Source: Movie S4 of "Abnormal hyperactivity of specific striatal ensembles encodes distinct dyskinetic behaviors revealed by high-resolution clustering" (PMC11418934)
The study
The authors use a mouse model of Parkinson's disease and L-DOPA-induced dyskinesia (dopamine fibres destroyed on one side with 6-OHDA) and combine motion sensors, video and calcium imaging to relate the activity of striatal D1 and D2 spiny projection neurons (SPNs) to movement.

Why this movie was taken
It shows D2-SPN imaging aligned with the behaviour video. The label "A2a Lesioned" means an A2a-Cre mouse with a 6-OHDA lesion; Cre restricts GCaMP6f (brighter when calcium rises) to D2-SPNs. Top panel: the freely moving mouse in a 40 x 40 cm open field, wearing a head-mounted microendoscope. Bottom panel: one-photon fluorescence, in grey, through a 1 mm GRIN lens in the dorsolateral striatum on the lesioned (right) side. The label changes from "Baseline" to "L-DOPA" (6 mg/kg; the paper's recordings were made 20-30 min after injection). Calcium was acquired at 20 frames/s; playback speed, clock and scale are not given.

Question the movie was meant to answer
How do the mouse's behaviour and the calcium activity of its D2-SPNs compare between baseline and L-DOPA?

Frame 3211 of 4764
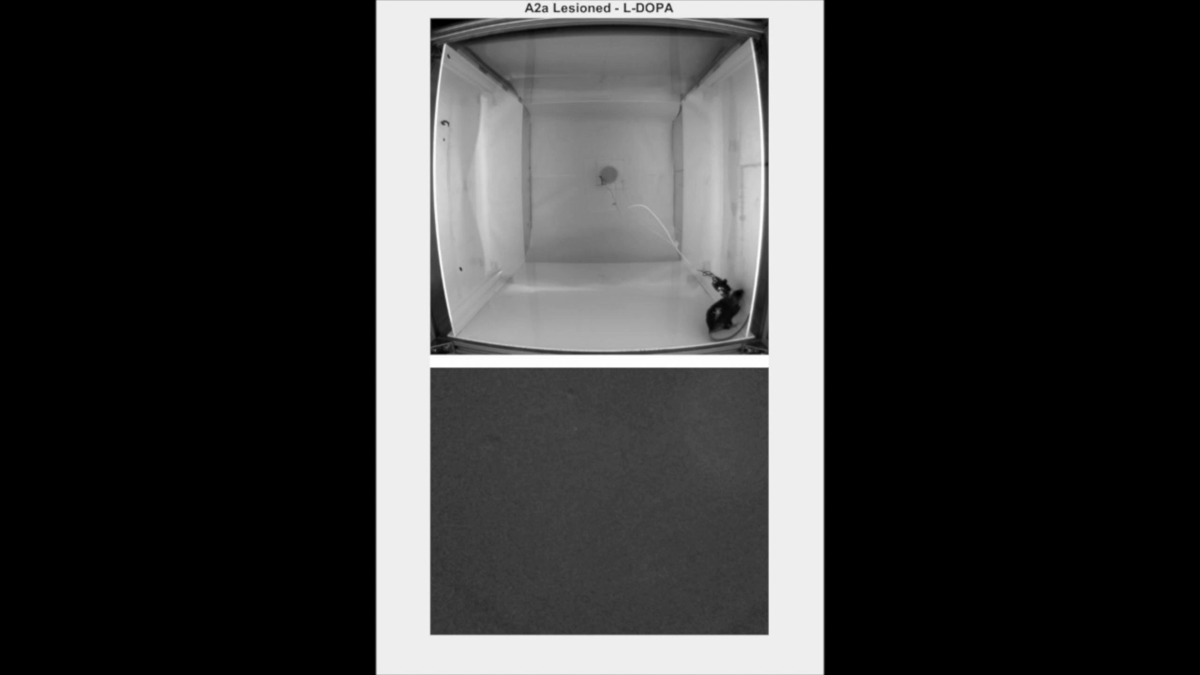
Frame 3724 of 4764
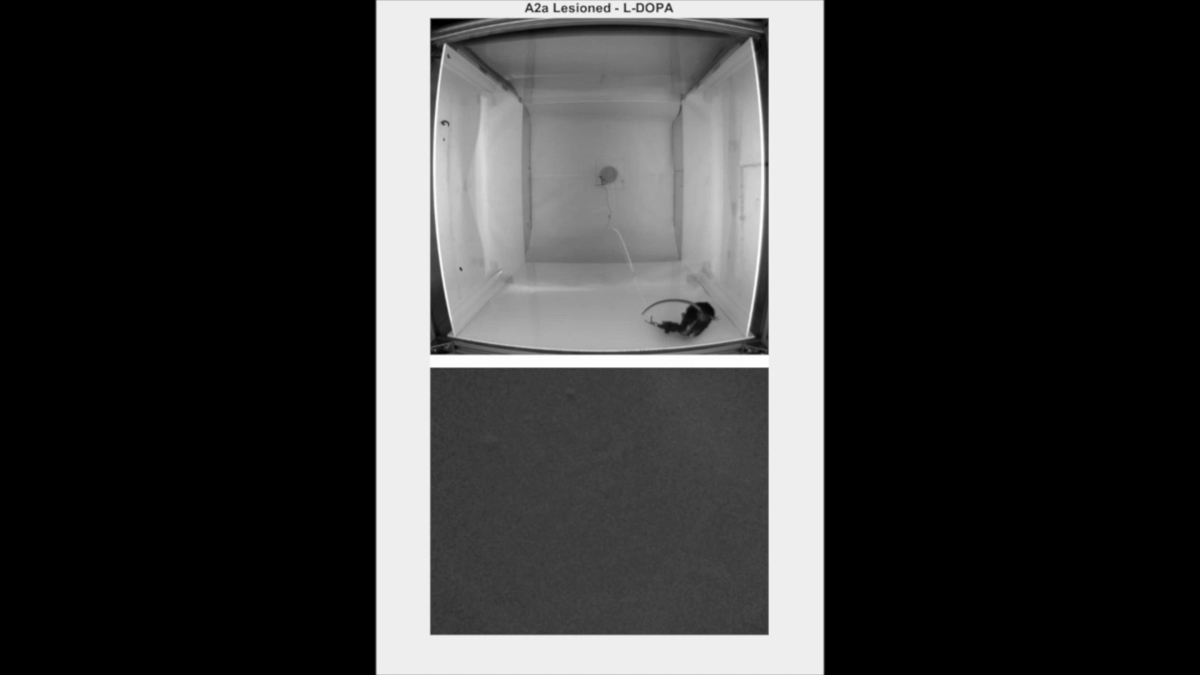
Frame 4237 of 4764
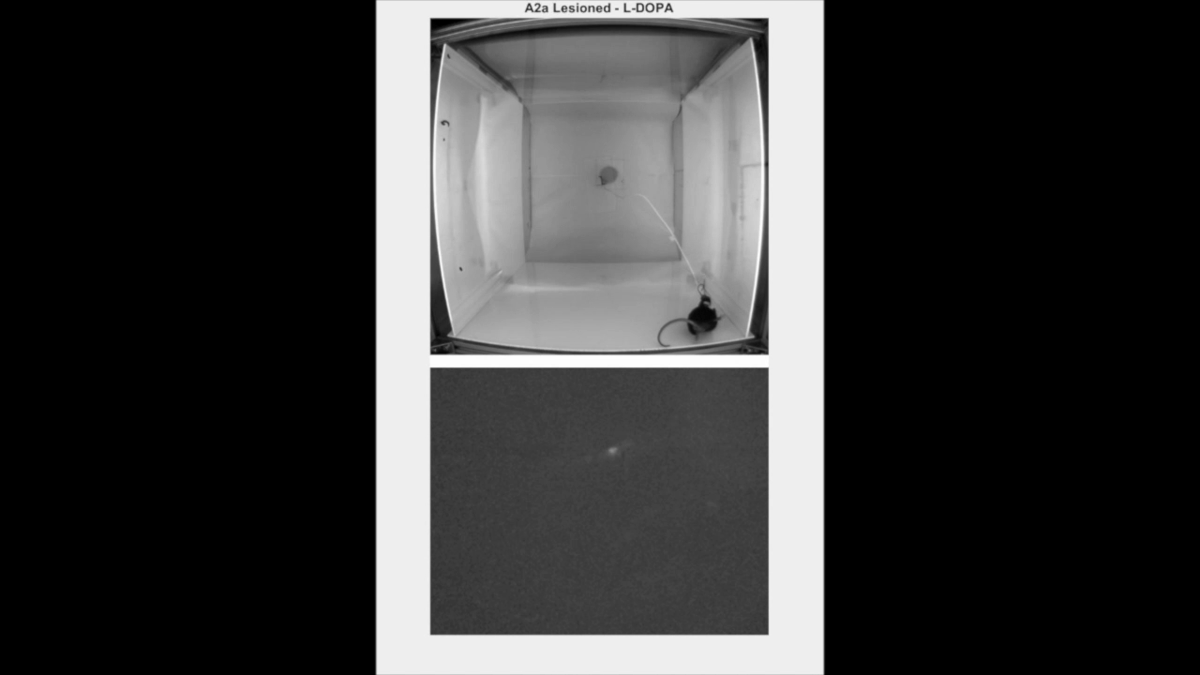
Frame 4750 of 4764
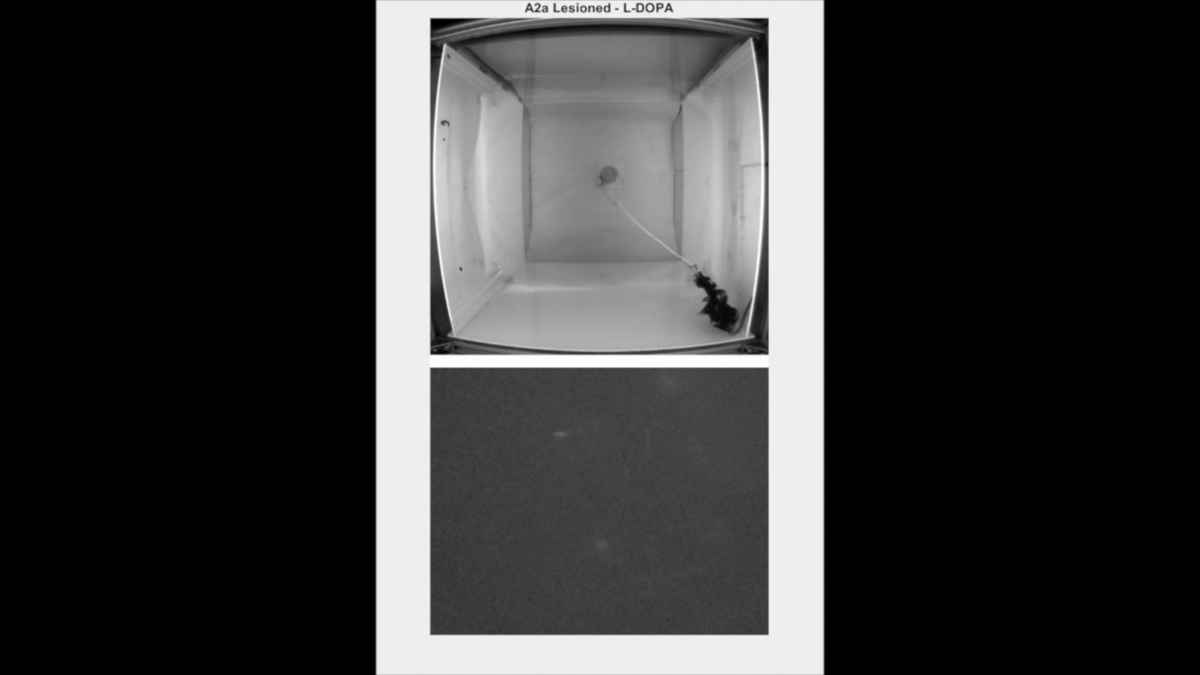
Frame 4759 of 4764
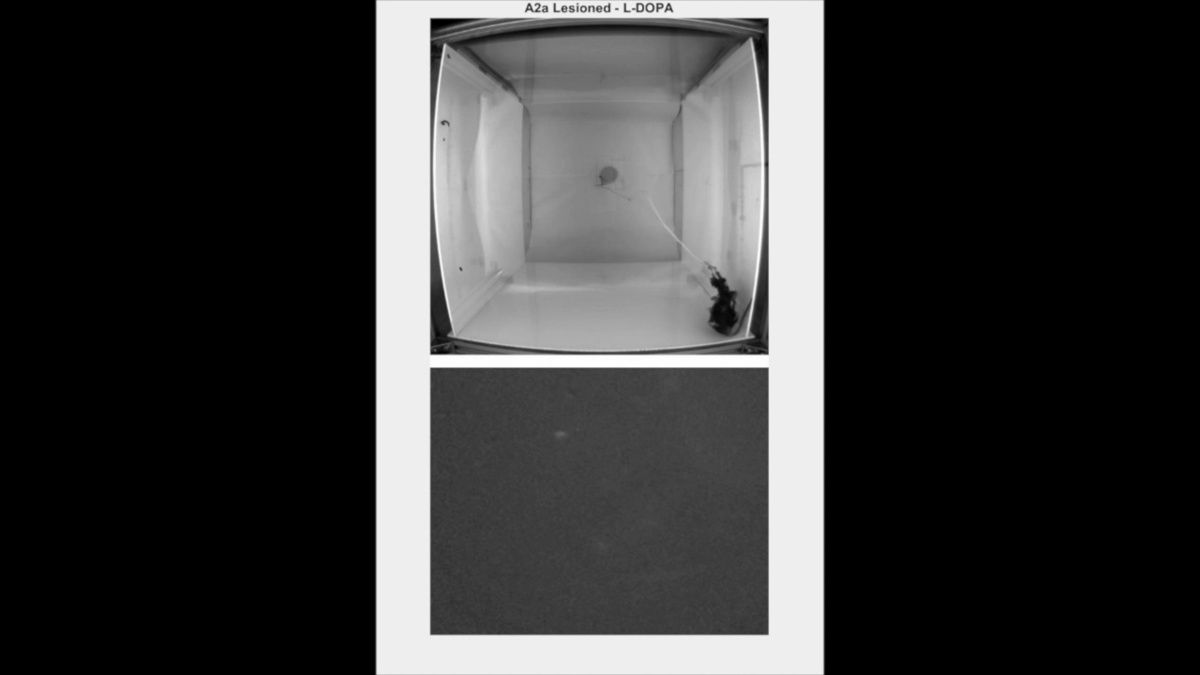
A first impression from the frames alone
D2-SPNs escape L-DOPA suppression mainly when contralateral turning stops. Seen: clear transients occupy about 46% of frames in the four long pauses and about 14% of the other L-DOPA frames (counts from the notes). Baseline activity was about equally common in walking and near-stillness. Known: D2-SPN activity normally rises around movement, and D2-receptor signalling lowers excitability. Inference: L-DOPA does more than lower D2-SPN output. It seems to impose an inverted relation to movement, deepest during drug-driven turning. D2-SPN firing could interrupt the turn, or the end of the turn could release the cells. Turning could also inhibit D2-SPNs through collaterals from strongly driven D1-SPNs or through interneurons.

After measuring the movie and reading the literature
Under L-DOPA, D2 flashes favour gaps between turns
In one clip of one dyskinetic mouse on L-DOPA, the sparse calcium flashes of D2 (indirect-pathway) striatal neurons were more frequent in seven low-movement gaps between turns than during turning, but about half of the flashes still began while the mouse was moving.

Not tested first: no other D2 movie exists among the three I opened, so replication, the full session and any causal test are missing. Turning was not isolated either; I used overall mouse motion as its proxy.

The first reader saw that D2 striatal neurons, largely silent under L-DOPA, flash mainly in pauses between turns. The occupancy is real. Over 257 L-DOPA samples, a bright transient was present in 50% of 46 paused frames and 13% of the others, more than any circular shift gave. At baseline the same measurement found plenty of activity and no preference (58% still, 63% moving). In one D1-SPN mouse under L-DOPA the sign is opposite, so the method does not always produce this contrast.

'Mainly' is too strong for event onsets. Of 57 onsets, 30 fell in low-motion samples, which make up 31% of the time, and 27 in movement. Six of seven lulls exceed the moving rate, three of the seven on a single event. The excess is clear at the loosest threshold, not significant at two stricter ones (p 0.12, 0.054), and absent in one cruder count. Leaving out any lull keeps it. Pauses and activity both grow over the clip, and moving frames reach 28% bright at the end. Image displacement changes with posture, but frames in the pause-like pose with the animal moving stay dim (15% against 55%). The bright first L-DOPA frame is probably stale and was excluded.

The interpretation must be trimmed. The pauses are not rest: hindquarters are planted while head and forequarters move more than in baseline stillness. The paper says dyskinetic mice stop locomoting to execute limb dyskinesia, so these may be another dyskinetic state; that is inference. The relation is not a clean inversion: the two largest bursts come as the next turn begins (4385, 4737). In four of four long pauses activity appears before the strict pause starts, so release by turn end is not shown. Mechanism is untested.

The source paper, the nearest that I opened, already ties 34% of D2-SPNs to relatively normal movement and 11% to pathological rotation. It also reports no significant difference in mean D2 rate among behaviours, which weighs against a general effect, and leaves L-DOPA rest unquantified. Only second-scale timing in one clip remains new.

I conclude that the association is probably real here, modest and of unknown generality. Aligning full-session events to turn starts and stops across the D2 mice would decide it.

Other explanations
1. Slow drug or time drift: pauses and activity both grow after 3345, and moving frames reach 28% bright at the end. Against: the occupancy effect holds within 3345-4761. About 20% as main cause.
2. Focus, displacement or motion blur hides cells in turning: speck relief changes with pose, no raw data. Against: pixel noise does not track motion, pose-matched moving frames stay low, baseline and D1 movies show bright cells in motion. About 15%.
3. GCaMP decay exaggerates pause occupancy: partly true; about 3.8-fold occupancy becomes 1.6-2.5-fold in onsets, 1.0-fold in one crude count.
4. Movement-onset firing at the next turn: 17 vs 9.2 onsets, p 0.053. Contributor; a difference remains without those samples.
5. Pauses are axial+limb dyskinesia, encoded by a D2 subset: residual head movement; the paper says limb-AIM mice stop locomoting. Not excluded; about 40% as the identity of the pauses.
6. D2 cells stop the turn, or collaterals silence D2 cells: untested.

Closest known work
Nearest, opened: PMC11418934 (the source). Same: lesioned mice, L-DOPA, fewer D2-SPNs tied to pathological rotation (11%) than to other N (34%). Left as new: only the second-scale timing within one clip, events favouring lulls between turns. Against: no mean-rate difference there.
PMC12139814 (opened, keyword passages): L-DOPA lowers D2-MSN activity, correlating with dyskinesia severity; not turn by turn in what I read.
PMC12080562 (opened, keyword passages): moment-to-moment dyskinesia correlation for direct-pathway neurons; no D2 pause result seen.
PMC8163504 and PMC11482940 (search abstracts only): ensemble size under dopamine change; lateral inhibition in dyskinesia. Pause relation not checked.

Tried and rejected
Rotation velocity by mask polar correlation was unreliable (flips near 90-180 degrees), so general mask motion stands in for turning; turning itself was not isolated. Leftward direction rests on clockwise image rotation and the bottom camera described, not on independent proof. A z>6 threshold was non-discriminating (81-96% of frames positive). Noise tracking motion was rejected. Pose alone was disfavoured with small n (18-41). Shift p values come from about 7 autocorrelated lulls and several thresholds, uncorrected, so indicative only.

